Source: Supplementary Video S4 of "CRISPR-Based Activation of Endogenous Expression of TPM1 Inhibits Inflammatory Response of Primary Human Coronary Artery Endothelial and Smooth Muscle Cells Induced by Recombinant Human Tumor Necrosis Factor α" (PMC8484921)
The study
The authors treat primary human coronary artery endothelial cells with recombinant human TNFα, a proinflammatory cytokine (made in HEK293 cells), and examine their actin organisation, adhesion, migration and cell–cell contacts. They also change expression of the tropomyosin gene TPM1 with CRISPR systems; no such change is described for the cells in this movie.

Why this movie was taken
It is the live recording of the in vitro tube formation assay. Cells were suspended in complete vascular growth medium and plated at 10,000 per well on growth factor-reduced Matrigel (a basement membrane gel) in an angiogenesis slide. Left panel, labelled CTRL: no TNFα. Right panel: 100 ng/ml TNFα. Contrast phase images, 10× objective, no fluorescent marker; grey levels report only cell shape and position. One image every 10 min for 24 h, 144 frames, played at 20 frames/s. No clock or scale bar is visible in the frames seen.

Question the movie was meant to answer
Does TNFα have any effect on how these cells arrange themselves on Matrigel over 24 h, and if so, what differs between the two panels?

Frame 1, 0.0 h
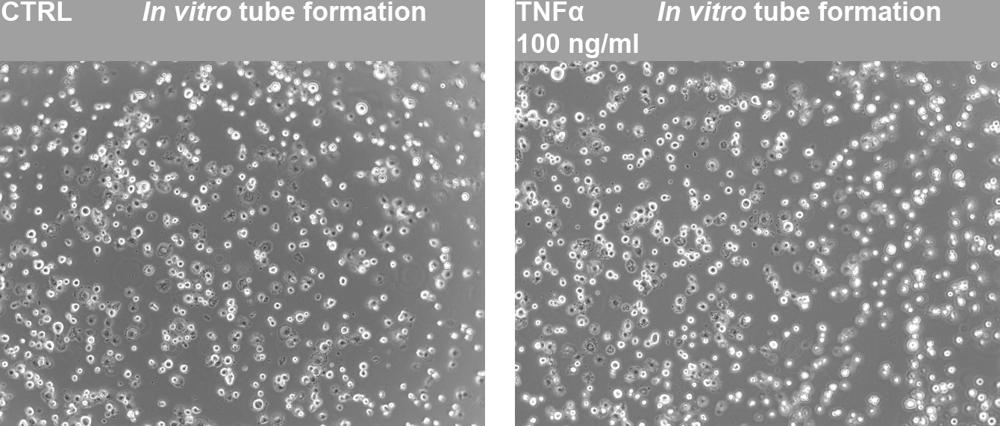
Human coronary artery endothelial cells, which line the heart's arteries, have been dropped as single cells onto a soft basement membrane gel rich in laminin and collagen IV. In other work on such gels, endothelial cells bind the matrix through integrins, spread, and pull on it with actin and myosin. The strained gel and the cells' own protrusions then guide neighbours toward each other, and cadherin junctions join them into cords around cell-free meshes within hours. TNFα, acting mainly through TNFR1, switches on NF-κB and can reorganise actin and loosen junctions, so it could alter spreading, traction, migration or cord stability; the movie tests whether the network's assembly or its survival changes.

At this moment neither population has a network. Most cells in both wells are still round and strongly refractile, as expected of cells that have settled but barely engaged the matrix. A minority look flatter, darker and granular, probably early spreaders, though some could be damaged cells. Cells lie singly or in small clumps, most likely from uneven settling rather than migration. The two wells look alike in cell state, with the TNFα field perhaps slightly more crowded, which matters because density itself affects cord formation. Cells toward one side of each field are blurred, so their spreading cannot be judged.

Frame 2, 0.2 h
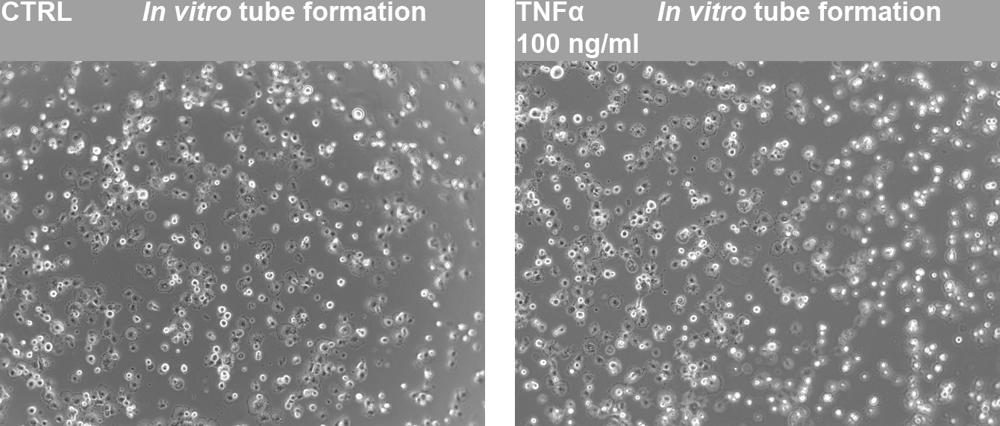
The endothelial cells are engaging the matrix and beginning to spread in both wells. Within about ten minutes many round, refractile cells have become dimmer, broader and granular with irregular edges, as thinning cells retard light less. A focus change could dim cells too, but sharply ringed round cells remain right beside flattened ones, so much of the change is probably real and cell by cell. That growing flat population favours early spreaders over damaged cells as the main reading of the dark, granular minority noted earlier.

Such speed fits integrins binding laminin and collagen, with Arp2/3-driven actin pushing the membrane outward, though none of this is labelled. Some neighbours now sit in tighter groups or short chains, perhaps through contact between their spreading edges, but there are no cords or meshes yet.

TNFα has not visibly blocked attachment or early spreading. An NF-κB-dependent change in protein levels would probably need longer to show, unless the cells were exposed beforehand.

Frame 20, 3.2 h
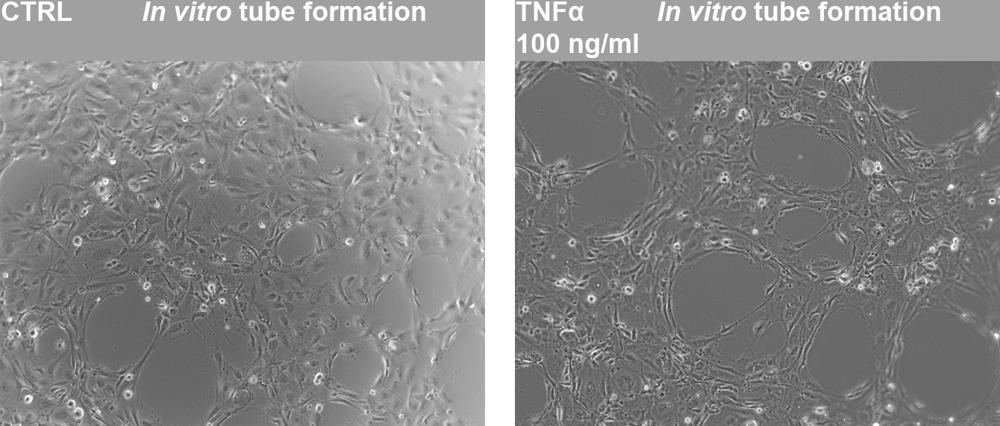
The endothelial cells have gone from scattered singles to connected networks in both wells. Spreading cells linked into short chains within the first hour and enclosed cell-free meshes by about 1.2 h. Surviving meshes then became rounder as elongated cells lined their rims, an arrangement that suggests tension along linked cells, although neither force nor junctions are labelled.

The wells now differ in how much gel the cells have cleared. Control cells have kept flattening into broad, nearly continuous patches that close several early gaps, so their total open area has stalled since about 2 h. TNFα-treated cells have kept widening larger, persistent meshes and have about twice as much open gel. Slender cells run along mesh rims in both wells, so a general change in cell shape under TNFα is not established here. TNFα therefore does not block network assembly; it may make cells retract or pull sooner, perhaps through Rho–ROCK signalling. Uneven seeding or gel thickness could also set gap size, and uneven illumination flattens control contrast, so one field per condition leaves this tentative.

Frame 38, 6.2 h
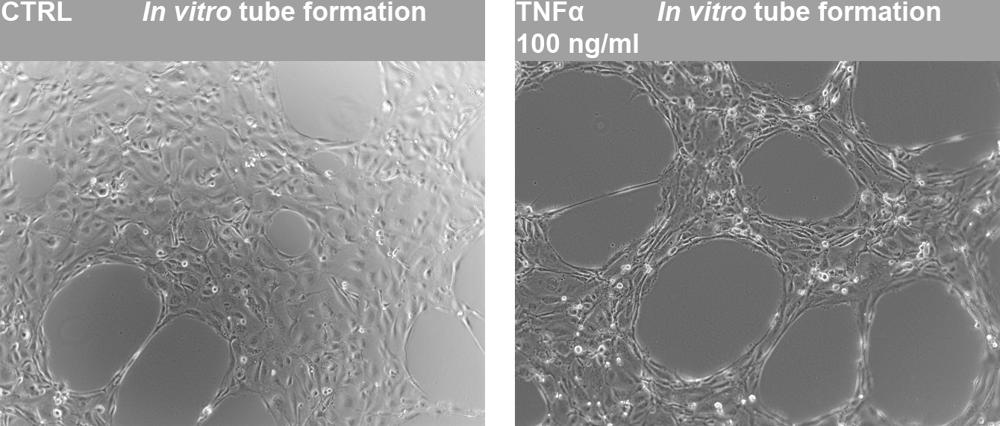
Both endothelial networks are coarsening: small meshes close while most large ones widen and round. In the control, several small openings fill by about 5 h, yet the paired large meshes grow and the cells between them narrow into a taut cord. A small central mesh persists, so size alone does not decide closure. TNFα-treated cells also close their smallest meshes. This softens my earlier contrast between closing control gaps and persistent TNFα ones.

The pattern suggests cells crawl or contract across small gaps, while actomyosin tension along the rims of larger ones draws cells back into the surrounding bands. Force is not measured, and gel deformation may contribute.

The stronger difference is now what lies between meshes. Control cells largely remain a broad, flattened sheet, whereas TNFα-treated cells pack into narrower, aligned bands, with one strand stretched thin across a mesh. TNFα may favour contractility over spreading, but initial density could also bias this. No network collapse is visible in either well.

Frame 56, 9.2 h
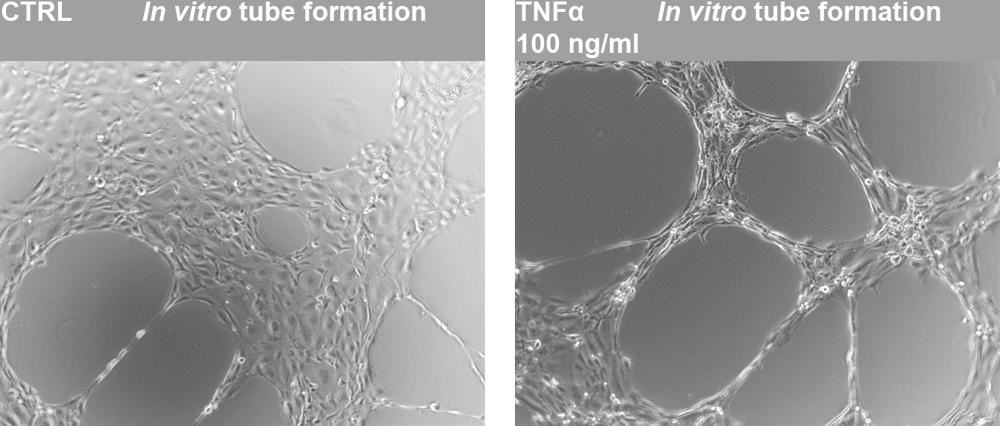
Both endothelial networks keep coarsening, and now mainly by drawing cells inward. In the TNFα well, broad bands condense into narrow cords meeting at compact nodes. The flattened bridge beside the lower paired meshes thins, and refractile cells become more numerous at the neighbouring node, clearly so by about 8.5–9 h; the plane of focus shifts near 8 h, so the start is uncertain. Rim cells pulling on linked neighbours probably feed these nodes as matrix anchorage yields. Refractile cells could be piled up, rounded by contraction or dying; phase contrast cannot distinguish these. One strand spanning a mesh fades and thins but still spans it. Another is swept sideways until it lies along its neighbouring band by about 7.8–8.2 h, closing the narrow gap between them, so a strand can be absorbed without breaking.

Control cells follow the same course: large meshes widen, and the cord between the paired meshes thins to a string of cell bodies. Their broad sheet persists but is shrinking. Since 6.2 h both populations have cleared a similar extra share of the field, about 13–14%, so control cells trail the TNFα-treated ones without moving visibly more slowly. TNFα may bring contraction forward; local density remains an alternative. Neither network is collapsing.

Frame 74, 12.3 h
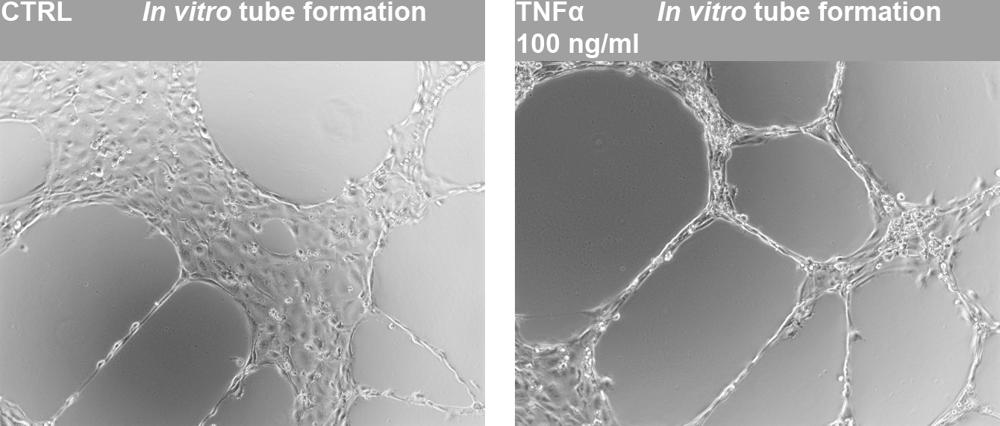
The TNFα-treated network has largely changed from bands into cords. Rims that were curved and several cells wide have narrowed into nearly straight strands meeting at three-way junctions, so the central mesh is now polygonal. Straightening fits tension along linked cells, probably actomyosin-driven, as their hold on the gel yields. The strand across the left mesh loses its cell bodies to its two ends from about 10.2 h, but a barely visible thread still joins them at 12.3 h as the whole strand is carried toward the neighbouring band. This looks like stretching of long cell processes rather than a clean break. The refractile node loosens at about 10–11 h into a wider ring of rounded cells even as its bands draw in, so it is not simply a sink for incoming cells; rearrangement, further rounding or death could explain this.

Control cells are also withdrawing: the large upper mesh expands, the sheet narrows, and the paired-mesh cord lengthens and thins. The small central mesh shrinks, consistent with crawling or squeezing by surrounding cells. Control cells have now cleared about 42% of the field, a share the TNFα-treated cells reached near 9 h, so TNFα still looks like an earlier version of the same condensation, although density remains a confounder.

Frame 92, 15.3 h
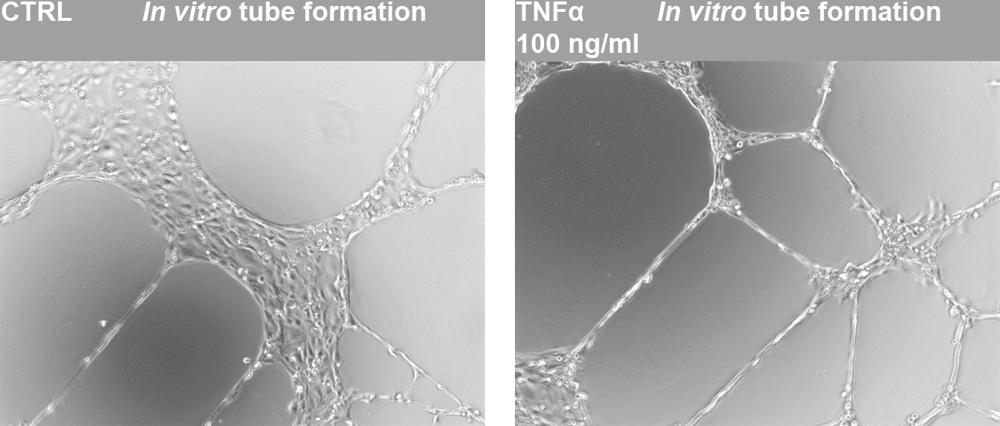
The control cells are drawing their flat sheet into a narrower, more aligned band between widening meshes, as the TNFα-treated cells did some hours earlier, which supports earlier condensation under TNFα rather than a separate pattern. Cells in the narrowing sheet become more parallel, probably orienting along tension between opposing rims. The small central mesh fills at about 14.2–14.5 h. The thick region at the junction to its side has also drawn into narrower cords.

Beside the sheet, control cells also add a connection. A branch peels off one cord from about 13.8 h, extends a fine process across the mesh and touches the facing cord by about 14.5–14.8 h, dividing one mesh into two. A rounded cell is left behind on the gel as the paired-mesh cord slides away from it, so cords can move without dragging every cell along.

In the TNFα well, the thread across the left mesh is laid onto the neighbouring band by about 13.7–14.2 h, and the central mesh's cords thin, one nearly to a smooth thread. The refractile node is compacting again. Rounded cells stud nodes and cords, suggesting weakening adhesion or some death, but phase contrast cannot separate these. The thinned cords still hold; starting density still limits the comparison.

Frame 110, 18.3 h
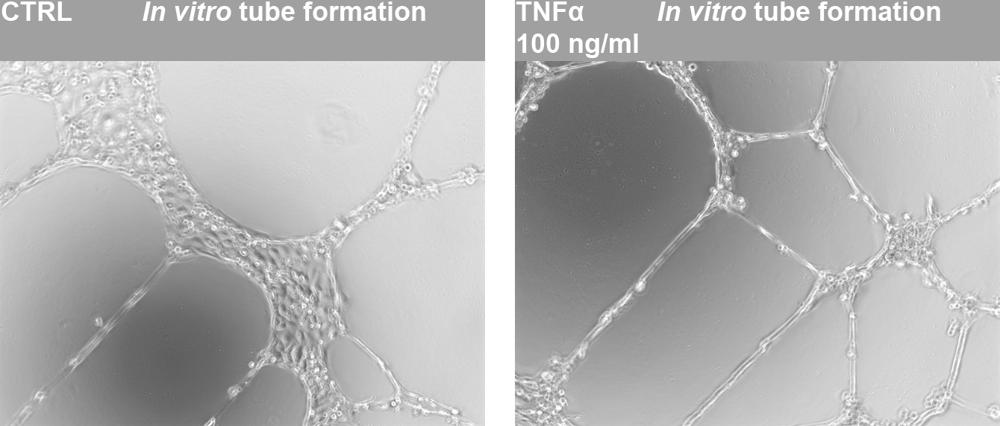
The TNFα-treated cells now keep a nearly fixed set of connections while their remaining thick regions tighten, whereas the control is still reshaping its tissue. In the TNFα well, the large mesh's rim narrows, its top edge straightening into a strand from about 17.3 h, and the refractile node draws its two clusters into one. No followed cord breaks. More rounded cells bulge from rims and nodes, probably as matrix adhesion weakens; some may be dying.

Control cells keep withdrawing from the sheet, whose waist between the large meshes narrows by about a third. Its cells look shorter and less crisp as focus slips, but they remain aligned along the band, so the orientation along tension is lasting through this interval. Beside the sheet, the new bridge shortens and draws its two cords together. The small triangular mesh beyond it narrows to a slit by about 18.3 h, a zipper-like closure in progress that is consistent with tension and cell–cell adhesion.

The control is catching up: its cells have cleared about 60% of the field against about 63% in the TNFα well, where clearing has nearly stopped. This again favours a difference in timing, with density still unresolved.

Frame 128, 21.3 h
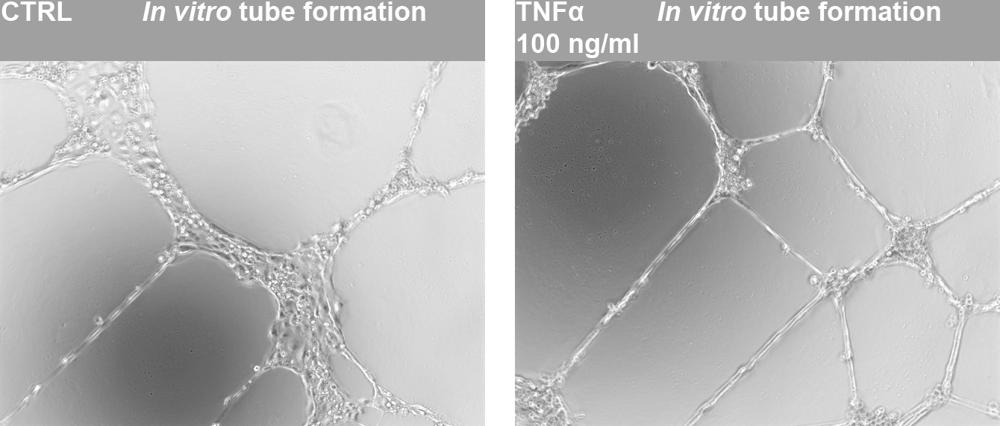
The TNFα-treated cells are now concentrating at junctions without changing the network's connections. Along the central mesh's short side, cells gather between two neighbouring junctions, which draw modestly closer and become one broad, compact node by about 20.3 h, while the cord running from it toward the refractile node thins to a near-smooth thread. Probably cord tension pulls the junctions together and cells slide or shorten into the node. The refractile node also tightens, its outward spur retracting by about 21 h. All followed cords hold.

Control cells are still moving large amounts of tissue: the sheet's waist becomes a cord-like bridge, narrowing by more than a quarter again, and the patch above it narrows. The cords bordering the triangular slit finish merging by about 19.2–19.5 h, and the small mesh beside the sheet shrinks to a narrow oval. The sheet's smooth lower rim develops bays from about 19.5–20.5 h, and cells in the lower sheet gradually lose their common alignment, perhaps because rim cells locally lose tension or adhesion as the sheet contracts. Clusters of small refractile cells come into view when focus shifts at 19.5 h, so when they formed is unknown; piling up or cell death are possible. The control still trails in drawing tissue into cords, which fits delayed condensation, though starting density could explain the lag.

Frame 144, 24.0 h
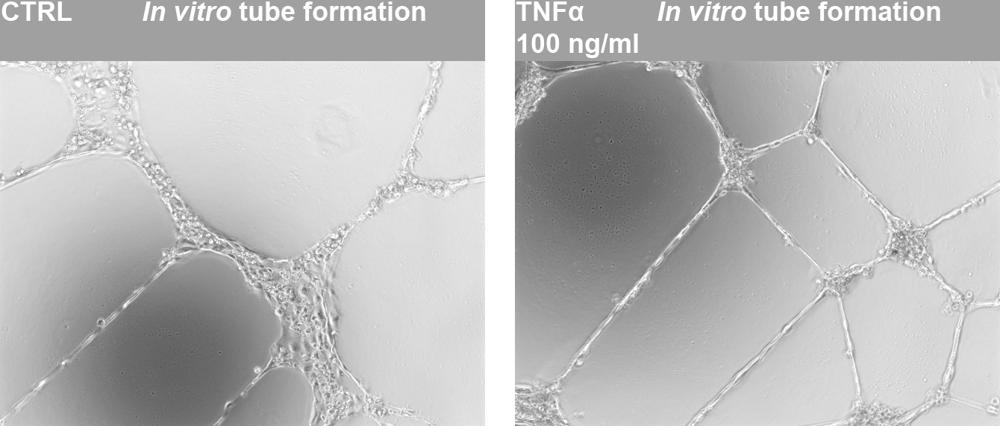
The TNFα-treated cells finish the day by compacting an existing junction while every followed cord holds. The broad node on the central mesh's short side still has rounded cells bulging from its flank at about 22–23 h; from about 23.2 h its two junctions draw together into a small star-shaped cluster by 24 h. Most bulging cells seem to be pulled in rather than shed, which favours cells still attached to their neighbours over widespread detachment, though some may be dying. Tension balanced among the incoming cords probably lets the node shrink without tearing them.

Control cells also keep condensing: the upper patch and the bridge below it narrow, and the small mesh beside the sheet shrinks to a thin slit that is still open at 24 h. A broad, multicellular sheet remains.

Both networks therefore survive 24 h, and both populations end with about two thirds of the field cell-free. What differs is where the cells sit: control cells hold a large share of their tissue in one sheet, whereas TNFα-treated cells are mostly in thin cords and compact nodes, apart from a dense patch at the field's edge. Earlier retraction, plausibly through greater contractility or weaker matrix anchorage, would fit. Because the control sheet is still condensing, a lasting difference cannot be excluded, and with one field per condition local density and gel thickness remain alternatives.

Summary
Human coronary artery endothelial cells bind a basement membrane gel, spread, link to neighbours and pull on one another. In other endothelial cells, blocking myosin II or ROCK stops such networks forming on a fibrous matrix (PMC6327038), so the pattern here probably reflects a balance between actomyosin tension, cell–cell adhesion and grip on the gel; none of these is labelled. At 0 h both wells hold mostly round single cells. Spreading is evident by about 0.2 h, chains form within the first hour, and cells enclose meshes by about 1.2 h.

By 3.2 h control cells form broad, flat patches that close early gaps, while TNFα-treated cells have about twice as much open gel. Both networks then coarsen: most small meshes close and large ones widen. The TNFα bands condense into cords and nodes and are mostly straight cords by 12.3 h. No followed cord clearly breaks; thin strands are instead swept onto neighbouring bands. The control sheet narrows to a waist by 18.3 h and a cord-like bridge by 21.3 h, but a multicellular sheet remains at 24 h.

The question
Partly. In this pair of fields, TNFα-treated cells differ in when they open the network and in where their tissue ends up, but not in their ability to build or keep it. They reach each stage of gel clearing, from 10% to 60% of the field, about 3.3–4 h before the control. The lag arises in the first hours, when control gaps refill, and then stays nearly constant, so TNFα goes with an earlier start rather than faster condensation. At 24 h both wells are about two thirds cell-free, yet control cells keep a large sheet where TNFα-treated cells hold thin cords, compact nodes and one dense patch at the field's edge. The two fields start within about 5% in visible cell number. In a human microvascular line, networks seeded above a threshold density end with the same number and size of meshes (PMC12074657), which weakens density as an explanation for the final pattern but not for the early lag. Gel thickness is another alternative, because thin Matrigel keeps endothelial cells as a sheet (PMC6327038). One field per condition means the movie cannot attribute the difference to TNFα.

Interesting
Strands can disappear without breaking. One TNFα strand is laid along its band by about 7.8–8.2 h; another thins to a barely visible thread and joins its band at about 13.7–14.2 h. In the control, a fine process bridges two cords at about 14.5–14.8 h, shortens, and the triangular mesh beyond it zips shut by about 19.2–19.5 h. Tension may draw cords sideways while VE-cadherin contacts lengthen. The sequence is clear; the molecules are a guess. Live VE-cadherin imaging with blocking antibody, and cutting the bridge, would test it.

Mesh fate depends partly on size. Most small meshes close while large ones widen, yet the small central control mesh lasts until about 14.2–14.5 h. Closure may pit crawling or contraction across a gap against outward pull from surrounding tissue. The mechanism is a guess. Patterned gaps of set size, with Arp2/3 or ROCK inhibition, would test it.

The refractile TNFα node loosens at about 10–11 h and condenses again from about 12 to 18 h. Nodes may be adjustable tension junctions rather than one-way sinks, though new cells rounding up could look the same. I am moderately sure of the reversal. Nuclear tracking, a death dye and laser cutting of incoming cords would separate movement, death and tension.

